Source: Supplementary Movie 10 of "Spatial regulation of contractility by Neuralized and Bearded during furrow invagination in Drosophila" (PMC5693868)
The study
The authors film early Drosophila embryos at gastrulation, when the ventral furrow forms, and alter Neuralized, Bearded (Brd) family proteins or myosin II activity in the mesoderm or ectoderm to test their roles in tissue mechanics.

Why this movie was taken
It combines loss of the Brd family genes with a treatment meant to lower myosin activity in the ectoderm. The embryo (label "2xTom>Mbs Brd") is homozygous for deletions removing all eight Brd family genes and carries two activated copies of Tom>Mbs, which expresses an active form of the myosin phosphatase Mbs in the ectoderm. Single greyscale panel: Gap43-Cherry, a membrane marker that outlines cells. The view is probably ventral, but this is not stated for this file. Live spinning-disk imaging at 22 °C; the printed clock is in minutes, 0' to 59', about 1 min per frame. Time 0 is the onset of apical constriction. No scale bar.

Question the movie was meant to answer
How do cell shapes and the tissue surface change over the hour in a Brd mutant embryo whose ectoderm expresses active Mbs?

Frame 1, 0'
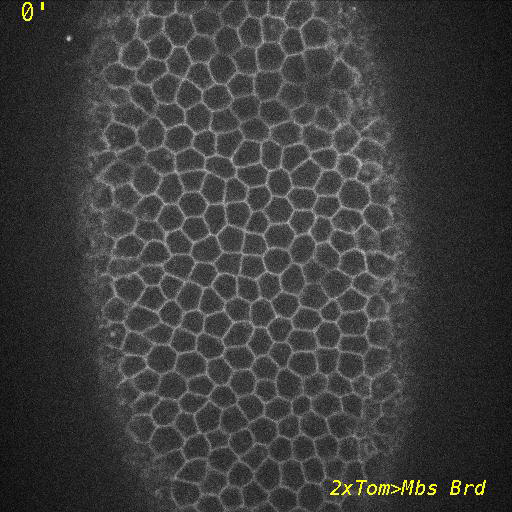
The embryo has a single-layered epithelium enclosing the yolk, and Gap43-Cherry marks the membranes of its newly cellularised cells. Normally, Twist and Snail specify the ventral mesoderm, where Rho signalling activates apical-medial myosin II. Pulling on adherens junctions, myosin shrinks the apices and helps fold the mesoderm inward, while the neighbouring ectoderm must yield and be drawn toward the midline.

Known work places the E3 ubiquitin ligase Neuralized on the mesodermal side of this balance: it promotes apical constriction, whereas Brd proteins inhibit it in the ectoderm. Without Brd proteins, Neuralized should be active in the ectoderm too, probably raising its contractility so that it resists the mesoderm's pull. Active Mbs, which dephosphorylates the myosin regulatory light chain, should counter this, so the experiment asks whether relaxing the ectoderm lets the mesoderm internalise.

At 0', the tissue is still an unfolded sheet. Its cells are closely packed polygons with broad apices, varying modestly in size, with no midline band of constricted cells and no furrow. If the view is ventral, mesoderm and ectoderm cannot yet be told apart by shape, so any tension difference has not visibly deformed them. The membrane marker does not report myosin activity itself.

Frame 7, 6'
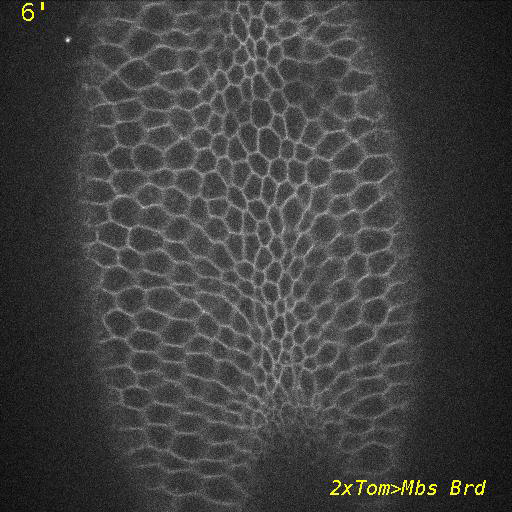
The mesoderm has begun constricting and is now bending inward, which confirms the ventral view. Midline cells change little for the first two minutes. Their apices then shrink, from about 3' near one end of the field and soon after at the other, and the constricted band joins across the middle by 5'-6'. Apical-medial myosin is probably pulling on junctions here, though Gap43-Cherry shows only the resulting shapes. Many midline apices are narrow across the midline and longer along it, as expected in a band under greatest tension along its length. Larger apices persist among small ones, so constriction is uneven.

At the end that constricted first, the midline surface has dropped out of the focal plane, probably as the furrow deepens. Flanking cells stretch toward the midline, so they are yielding to its pull. Some may be marginal mesoderm rather than ectoderm, and without a Brd-only comparison this compliance cannot yet be credited to Mbs.

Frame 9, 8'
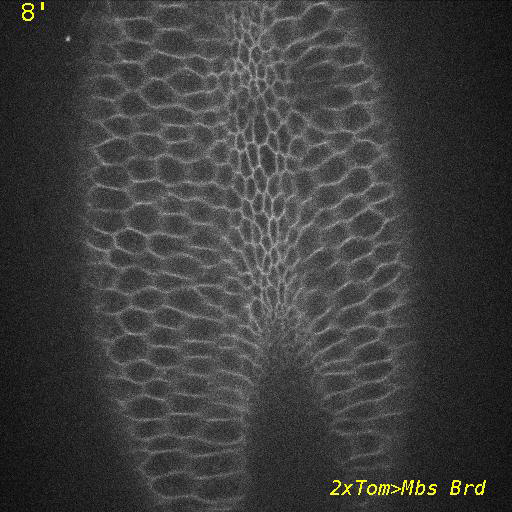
The mesoderm is folding inward progressively along the midline. Cells ahead of the fold shrink and narrow first, then drop out of the focal plane, so the front of the depression advances several cell lengths in two minutes. This order favours real invagination over focus drift. The fold has not closed, as a wide gap still separates its shoulders.

Farther along, the constricted band has become narrower and denser over its whole visible length. Most apices there are now slender along the midline, and the few large ones have narrowed too. Apical myosin is probably still pulling through connected junctions.

Flanking cells stretch more strongly toward the midline, several rows out, and fan around the advancing front, so they are lengthening rather than blocking the pull. Only about fourteen cells span the visible surface, whereas wild-type mesoderm is about eighteen cells wide. Many stretched cells may therefore be marginal mesoderm, and the ectoderm's compliance remains largely untested here.

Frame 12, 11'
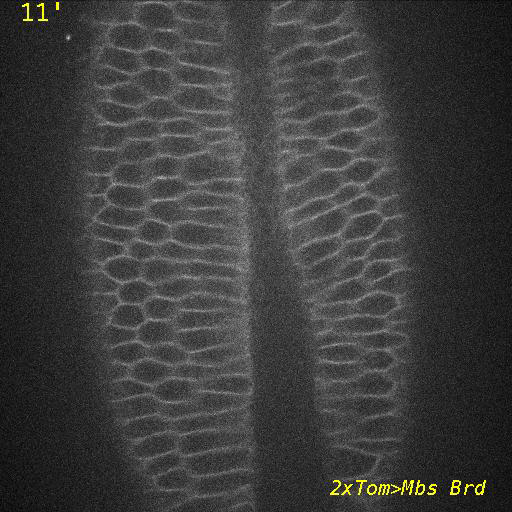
The mesoderm has now bent inward along its whole visible length. Its constricted apices sink from both ends toward the middle, echoing the order in which they constricted. The last sharply outlined apices lie mid-field at 9', are blurred and dropping by 10', and are gone from the focal plane at 11', leaving a continuous trough. This speed fits the wild-type switch from slow apical constriction to rapid invagination, in which cells also shorten along their apical-basal axis, but a surface view cannot show that shortening or the fold's depth.

Flanking cells now form the lips of the furrow, and many are drawn into long parallel strips across its edge, while those farther out remain rounder. The pull therefore falls mainly on the nearest rows. The lips have moved only slightly closer at the end that folded first, so the furrow is still open. With only three or four cells visible per side, the stretched rows could still be marginal mesoderm. Closure will better test whether the ectoderm yields.

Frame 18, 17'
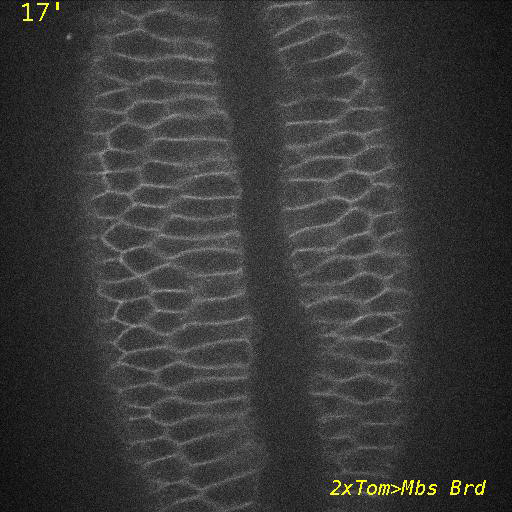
The furrow has stalled open: the mesoderm has bent inward, but its lips do not meet. The lips draw modestly closer toward the end that was widest at 11', but at the opposite end they part again from about 15', and by 17' the gap is a little wider almost everywhere. Because the whole lip line widens together in that last minute as the image softens, part of it probably reflects lips dropping below the focal plane. In wild-type embryos of the same study (Supplementary Movies 1 and 8), the trough is already a narrow slit by 10' and the lips meet across most of the field by about 13', so closure here is delayed. The inward pull is probably balanced by resistance, or the mesoderm is not sinking deep enough.

The lip cells remain stretched toward the midline, so the flanks are still loaded. The slender strips along the lips have given way to fewer, broader elongated cells. Inner cells may have rolled into the furrow with outer rows replacing them, or lip cells may have widened as tension eased; few can be followed well enough to decide. In the Brd-only embryo (Supplementary Movie 5), constricted mesoderm still lies largely at the surface at 17', so this embryo folds further, but any rescue looks incomplete so far.

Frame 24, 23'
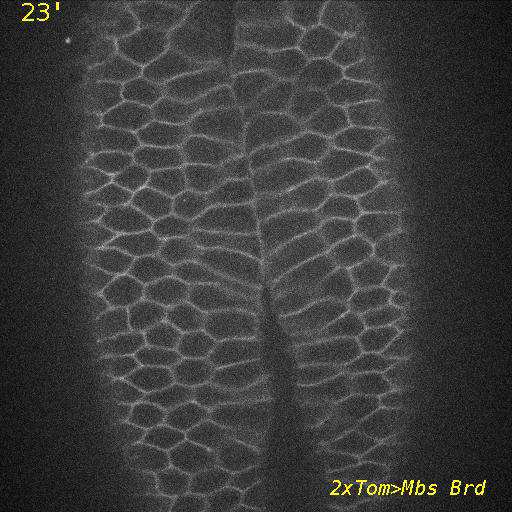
The furrow is now closing, so the open gap noted at 17' was a delay rather than a lasting stall. The lips approach slowly until about 19', then faster, and first touch in the middle of the field at about 21', roughly eight minutes later than in the wild-type movies. From there they seal progressively toward one end, leaving a single membrane line between opposing cells by 23'. The other end is narrowing but still open.

Both flanks advance, and additional rows of rounder cells come into view beside them, so lateral tissue is probably being drawn toward the midline while the mesoderm sinks. From about 21' the sheet also begins to slide and lengthen along the midline, by about 3-4% per minute, so axial elongation starts while the furrow is still closing, as it does in the wild-type movie.

Many lip cells near the sealed stretch become shorter and broader, as expected if closure relieves tension. In the companion MyoII-GFP channel of this embryo (Supplementary Movie 11), apical myosin in the flanks is still at its starting level at 22', whereas in the Brd-only embryo (Supplementary Movie 8) ectodermal myosin has already risen by about half. That supports Mbs making the ectoderm yield, though from single embryos.

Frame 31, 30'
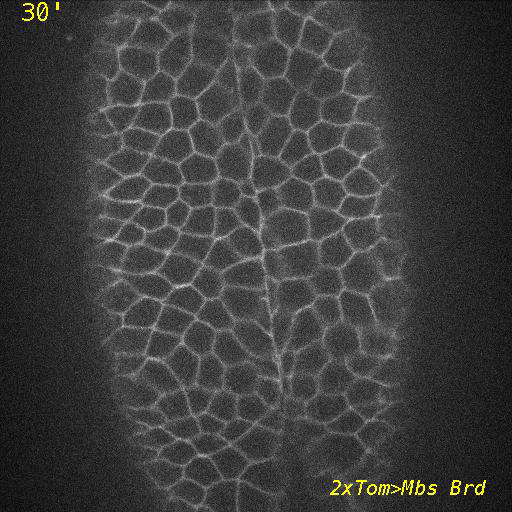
The furrow has now sealed along almost its whole visible length, leaving a nearly straight membrane seam between the two flanks. The closing point travels about three cell lengths toward the end that was still open, but the flank cells beside it travel almost as far. The lengthening sheet therefore carries most of the zip along, and true sealing adds only about a cell length or less, while the gap ahead narrows and grows shallower as it slides out of view. By 30' only a short, dim stretch remains beyond the seam, where the cells probably still sit lower. In the wild-type movies of this study the same end also stays open until about 30', so the delay is clearest in the middle of the field.

Cells behind the closing point lose their stretched shape and become compact polygons, first beside the older seam and then beside the new one. This order strengthens the idea that closure relieves tension, although cells still emerging from the curved lips would also look rounder. Several small apices now border the seam, probably mesectoderm, perhaps still partly tucked into the groove. No mesoderm remains exposed along the seam, so it has presumably been internalised, though its depth is hidden. Closure is largely successful, as expected if Mbs makes the ectoderm more yielding.

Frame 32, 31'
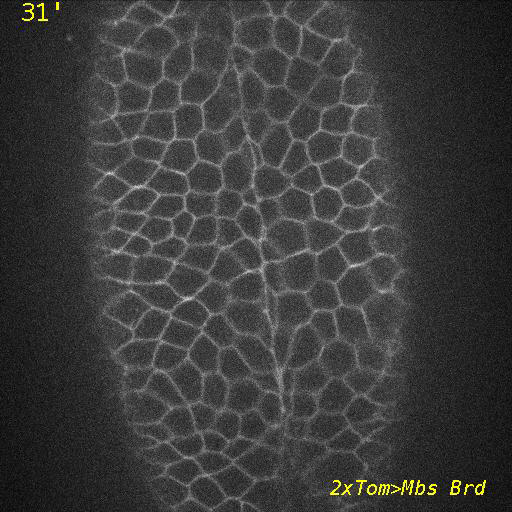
The ectoderm is extending as a germband: it narrows across the sealed midline by about 5% in this minute and lengthens along it by about 3%, a pace it has kept since about 21'. The apparent narrowing partly reflects curved flanks rolling into view. Outer cells on both flanks shift inward about equally, and lateral neighbours come into view behind one flank. Some cells touching the seam keep rounding up from their stretched, pointed shapes, so tension there is probably still easing. Small or slender apices become better outlined along the seam, as if mesectoderm cells were rising out of the groove, though a slight change in focus would look similar.

The sheet slides along the midline, and cells near the still-closing end move roughly twice as far as those at the opposite end; the closing point moves almost entirely with them. In wild type, ventral germband cells travel toward the posterior, so the still-closing end is probably posterior. Known drivers are cell intercalation and a pull from the invaginating posterior endoderm (PMC11081494). No neighbour exchange stands out in this single minute.

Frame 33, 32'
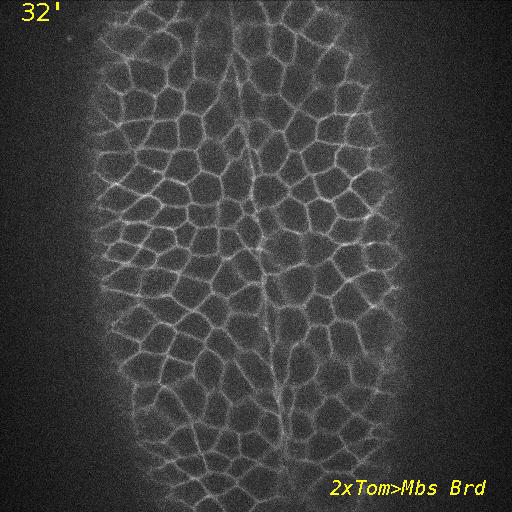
The germband keeps extending at the same pace, lengthening by about 3% and narrowing by about 6% in this minute. Outermost cells on both flanks shift equally toward the midline, while cells near the still-closing end again slide about twice as far as those at the opposite end. Uniform drift would not spread the cells like this, although curved tissue rolling into view adds to the apparent narrowing.

In wild type, planar-polarised junctional myosin drives the intercalation behind much of this elongation. In one flank, a contact lying across the long axis, shrinking since about 24', has closed to a vertex, and the two cells it joined begin to part along the axis, as an intercalation step would do. Most other cells keep their neighbours in so short a time. In the companion MyoII-GFP channel of this embryo (Supplementary Movie 11), apical myosin in the flanks has only just begun to rise above its starting level, about fifteen minutes later than in the wild-type embryo of Supplementary Movie 8. Early extension here therefore needed little of it, and pulling from the embryo's posterior end may contribute.

Presumptive mesectoderm apices beside the seam remain slender.

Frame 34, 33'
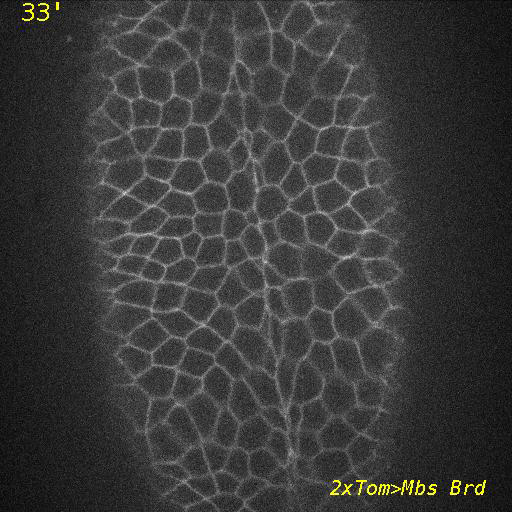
The germband continues to narrow and lengthen, by about 4.5% and 2.5% in this minute. Outer cells on both flanks converge relative to the midline, and cells toward the still-closing end again travel farther along it, now roughly one and a half to two times as far as those at the opposite end. This graded motion has persisted since about 21', so simple drift is unlikely, though rolling of the curved tissue still contributes.

One short contact lying across the embryo's long axis, near the seam, shrinks almost to a four-way junction. In germband extension, myosin-driven loss of such transverse contacts begins intercalation. No new contact has formed there yet, but in one flank two cells that were neighbours along the axis when the furrow was closing are now clearly separated, so exchange has begun elsewhere. In the companion MyoII-GFP channel, junctions lying across the axis now carry about a third more myosin than those along it, as planar polarity requires.

Several slender presumptive mesectoderm apices beside the seam become better outlined, and some slightly broader, consistent with their emerging from the groove; a focus change could look similar. The closing point mostly moves with the tissue, showing no clear gain.

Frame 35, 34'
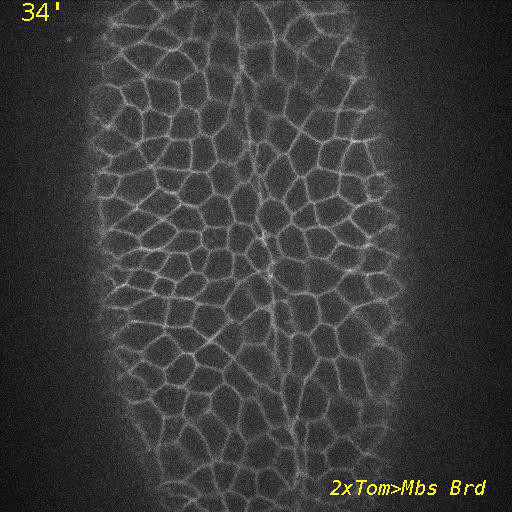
The germband keeps narrowing and lengthening, though a little more slowly, at about 2% per minute along the axis. The whole sheet slides along the midline by about half a cell length, but cells near the still-closing end again move about one and a half times as far as those at the opposite end. Flank cells also converge on the midline, more clearly on one side, where new lateral cells come into view, while the seam itself shifts sideways. A slight roll of the curved tissue therefore adds to true convergence.

Intercalation accompanies this. In one flank, a transverse contact that had been shortening since the furrow closed reaches a four-way vertex, while another pair in that flank has already separated along the axis. Individual exchanges take roughly ten minutes, which is why little changes in any one minute. Cell-shape change and pulling from the embryo's ends may contribute too.

Presumptive mesectoderm apices no longer change uniformly: some beside the seam gain sharper outlines, while at least one small apex narrows to a sliver. Steady emergence from the groove is therefore too simple; neighbours may squeeze some cells, or their depth may vary. The closing zip gains less than a cell length relative to the tissue.

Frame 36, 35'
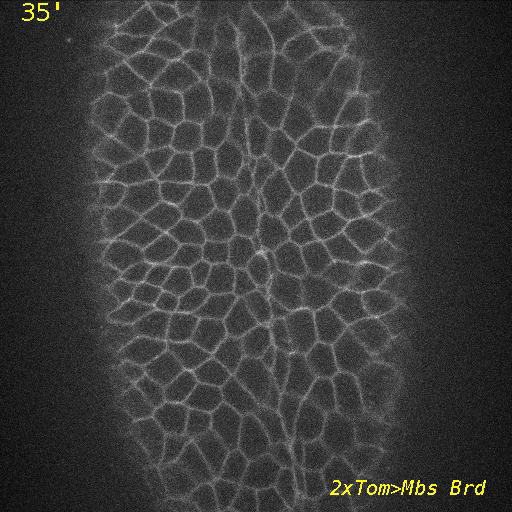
The ectoderm is still narrowing toward the midline and lengthening along it as the germband extends. Cells near the still-closing end slide more than one and a half times as far as those at the opposite end, and flank cells converge about equally from both sides while the seam stays in place. Because both flanks approach the seam, a simple roll cannot explain this interval's motion.

Junction remodelling is slow but real. Some four-way vertices in the flank persist, but others have resolved: cells that were neighbours along the axis at the end of closure are parted, with side neighbours meeting between them. These exchanges go in the direction expected of germband extension.

The midline changes most, and unevenly. Mid-field, one pointed cell beside the seam rounds into an oval with a stronger Gap43-Cherry edge, while the slender apex across from it thins. Farther along, a tiny apex becomes clearly outlined. Presumptive mesectoderm cells are probably jostling for surface as they settle, though small depth changes could contribute. The brighter edge may be folded or overlapping membrane and does not show myosin activity. The closing zip essentially moves with the tissue.

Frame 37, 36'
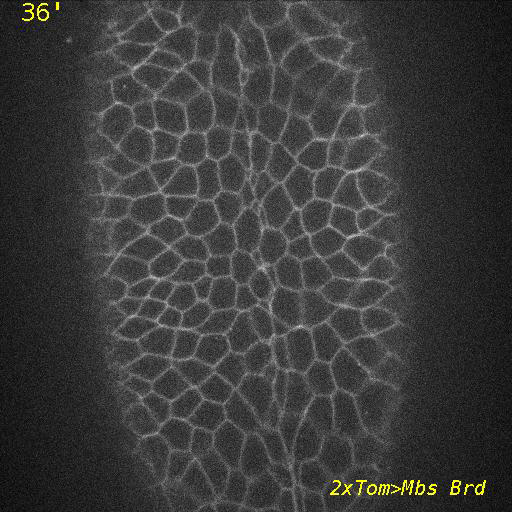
The germband is still lengthening and narrowing, but the lengthening has eased to about 2% per minute, from about 3% at 31'. Cells toward the late-closing end slide about one and a half times as far as those at the opposite end, and mid-field cells already move almost as far. Both flanks approach the seam by a similar amount while the seam itself shifts slightly sideways, so one flank can look as if it barely moves although true convergence continues. Some rolling of the embryo is superimposed.

In the flanks, some near four-way vertices persist, while other transverse contacts have already been lost, so intercalation is slow rather than absent. In the companion MyoII-GFP channel of this embryo, junctions lying across the axis now carry nearly twice as much myosin above background as those along it, as in wild type. Mbs has therefore not abolished this polarity.

At the midline, presumptive mesectoderm cells keep competing for surface. The oval cell that rounded up last minute becomes smaller, and its thick membrane cap condenses toward one point, which fits a transient fold. A small oval apex farther along shrinks to a triangle between larger neighbours. These reversals suggest squeezing or changing depth rather than steady emergence from the groove.

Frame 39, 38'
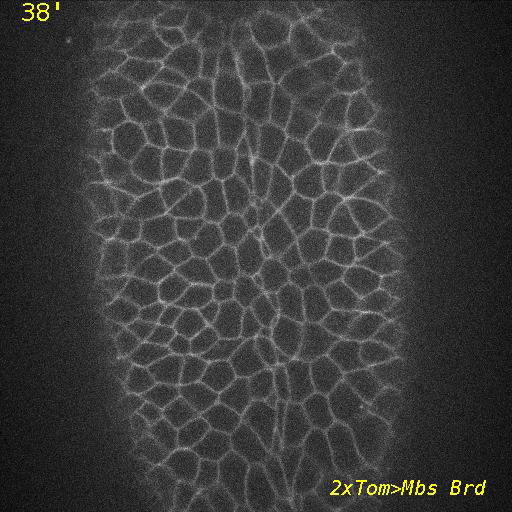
The germband continues to lengthen and narrow, by about 1.6% and 3% per minute. Cells near the late-closing end slide about one and a half times as far as those at the opposite end. The whole sheet, seam included, drifts toward one side, so one flank seems to move more and exposes new lateral cells, but measured from the seam both flanks converge about equally. Rolling is therefore added to a true narrowing.

Intercalation is completing in places. In the flank that exposes new cells, a small apex becomes more triangular as its short transverse contact shrinks almost to a point, and there a new side-by-side contact begins to appear at a former four-way vertex. Another vertex nearer the seam is still four-way.

Beside the seam, the oval cell re-expands into a polygon and its membrane cap thins, strengthening the reading of a transient fold. Farther along, a small apex becomes rounder and better outlined. Presumptive mesectoderm cells thus still fluctuate, through squeezing or changing depth, without reopening the seam.

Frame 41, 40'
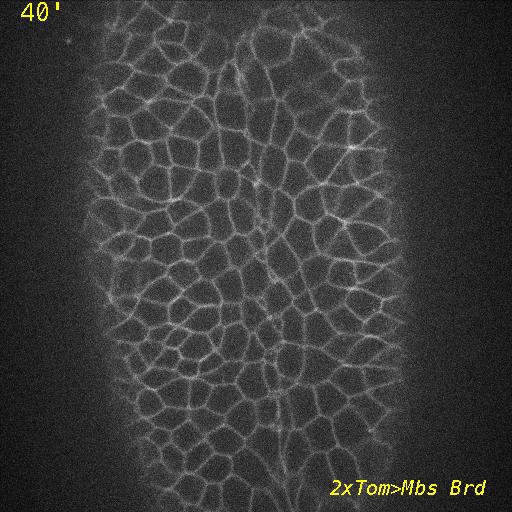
The germband is still lengthening along the midline, but only by about 1% per minute, and its narrowing has fallen by half or more, to about 1-2% per minute. Mid-field cells now travel about as far as those near the late-closing end, roughly 1.4 times the distance at the opposite end. A larger share is therefore common sliding, from embryo movement or pull beyond the field. The seam drifts sideways with the sheet, so rolling still contributes.

Neighbour exchanges are now plainer among the flank cells. Near the seam, a transverse contact that had stood as a four-way vertex has resolved, with its two cells parted along the axis and their side neighbours meeting between them; in the same flank another new side-by-side contact lengthens. The triangular apex noted at 38' narrows further, and another near the seam on the opposite flank shrinks from a polygon to a small triangle, which could be apical shrinkage or changing depth. Some multicellular vertices persist unresolved.

At the midline, the re-expanded oval cell narrows again while a tiny triangular apex becomes outlined just beyond it, beside a persistent thick membrane point. The fold there thus looks less transient than I suggested. The seam stays closed, so presumptive mesectoderm cells shift without losing the closure.

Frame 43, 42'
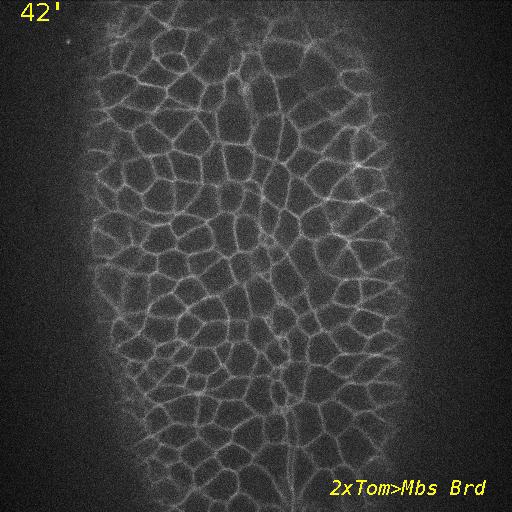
The ectoderm keeps sliding along the midline, with cells toward the late-closing end moving about one and a half times as far as those at the opposite end, so slight lengthening probably continues. Narrowing is barely supported this time: both flanks and the seam shift sideways almost together, suggesting that rolling or drift dominates.

Near the seam on the less mobile flank, the membrane between two neighbouring cells is faint at 41' and unseen at 42', leaving what looks like one long apex. A similar boundary fades beside the midline near the early-moving end. Local cell fusion is possible, but a membrane dipping below the focal plane is at least as likely; persistence would help decide.

A slender presumptive mesectoderm cell just past the thick membrane point widens into a polygon, and that point softens, so the fold may be relaxing. A small triangular flank apex also re-expands, which weakens my suggestion that its shrinkage foreshadowed neighbour exchange.

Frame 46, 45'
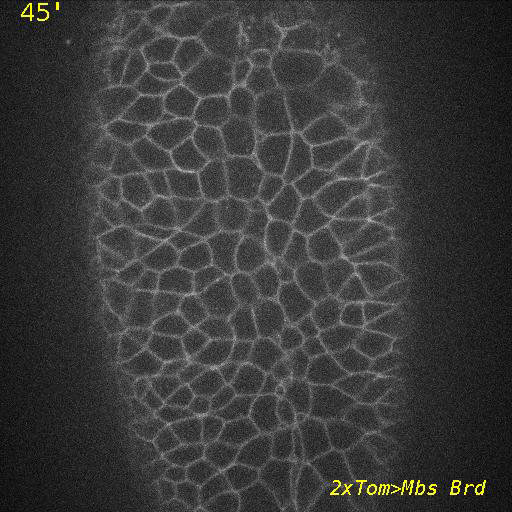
The missing cell boundaries have returned, which rules against the fusion I considered at 42'. The long apex beside the midline is two cells again by 43'-44', and the elongated one near the early-sealing, slower-moving end also shows a clear dividing membrane by 45'. Those membranes had probably dipped out of focus.

The ectoderm no longer narrows uniformly. Cells still converge weakly toward the late-closing end, but at the other end the flanks move apart and several apices broaden. Mid-field cells slide as far as those at the late-closing end, so lengthening is now confined mainly to the slower half. Stretching, flattening or rolling tissue could explain this better than convergent extension.

Mid-field, a slender presumptive mesectoderm apex steadily widens into an oval, probably by gaining surface as it settles. In one flank, a small apex flattens to a transverse sliver, suggesting local compression. In wild type, cells also round up for mitosis around this stage, but no cleavage is evident here.

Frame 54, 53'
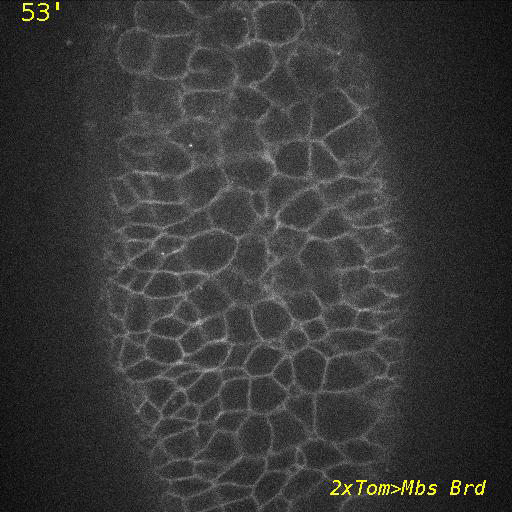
Ectodermal cells are now entering mitosis, most clearly near the early-sealing end, which is probably the anterior. Large, rounded cells appear there by about 47'-49' and fill that end of the view from 50'. By 52'-53' at least one shows a membrane reaching only partway across it, as expected of a cleavage furrow, though focus or folding could mimic a partial membrane and no marker shows chromosomes. A conspicuous pair of domed cells sharing a flat wall is not a division product, because those two cells were already neighbours at 43'. In wild type, the first lateral ectodermal divisions come about 32 minutes after germband extension begins (PMC11081494), which fits the start of lengthening at about 21' here. The apical broadening I attributed at 45' to stretching or flattening may partly have been mitotic rounding.

Isolated cells elsewhere also swell, including one beside the seam and one in a flank toward the late-closing end, while many flank neighbours remain narrow transverse strips, perhaps squeezed.

Axial sliding comes to rest: cells in the middle of the field move less than a cell length from 45' to 53'. Lengthening falls below 1% per minute, whereas it continues at about 2% in the wild-type movie at 45'-47', but nothing slides back, so the earlier extension is kept. The midline becomes irregular but stays closed, so the internalised mesoderm is not re-exposed.

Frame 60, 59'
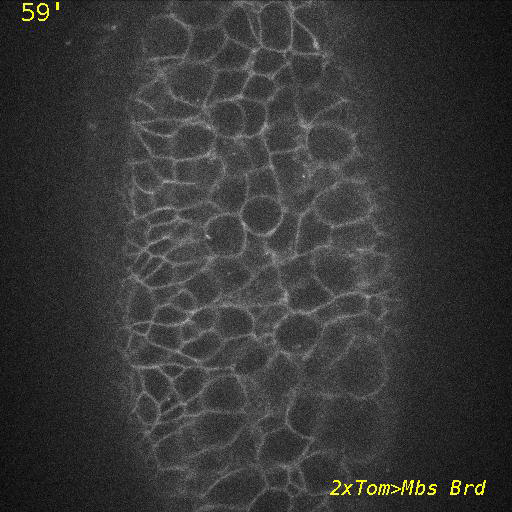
Mitosis is probably spreading through the superficial epithelium while divisions finish near the early-sealing end. There, many large rounded cells have given way to smaller ones with complete dividing walls; in one, a rounded cell seen at 55' is split by a curved wall by 56'-57', though not every parent can be followed.

Beside the midline, a small apex first becomes clear at about 55', widens to an oval by 57'-58' and is nearly circular at 59'. Mitotic rounding would explain this, and in wild type the mesectoderm divides as its own domain, MD14 (PMC9262390). Some midline widening I called settling may therefore have been pre-mitotic. Emergence from depth remains possible, and this cell shows no cleavage.

Toward the late-closing end, one flank now has very large, dim-edged apices, perhaps swelling for mitosis, while the opposite flank keeps small, squeezed cells.

The straight seam is hard to trace, but no gap reopens and no band of small constricted mesoderm cells returns. In the Brd-only embryo (Supplementary Movie 5), such a band is back at the surface by 27'-33' and stays there. Over the hour, the furrow closes late and stays closed, and the germband's early extension is kept, though it slows sooner than in wild type. That contrast supports crediting the lasting closure to Mbs.

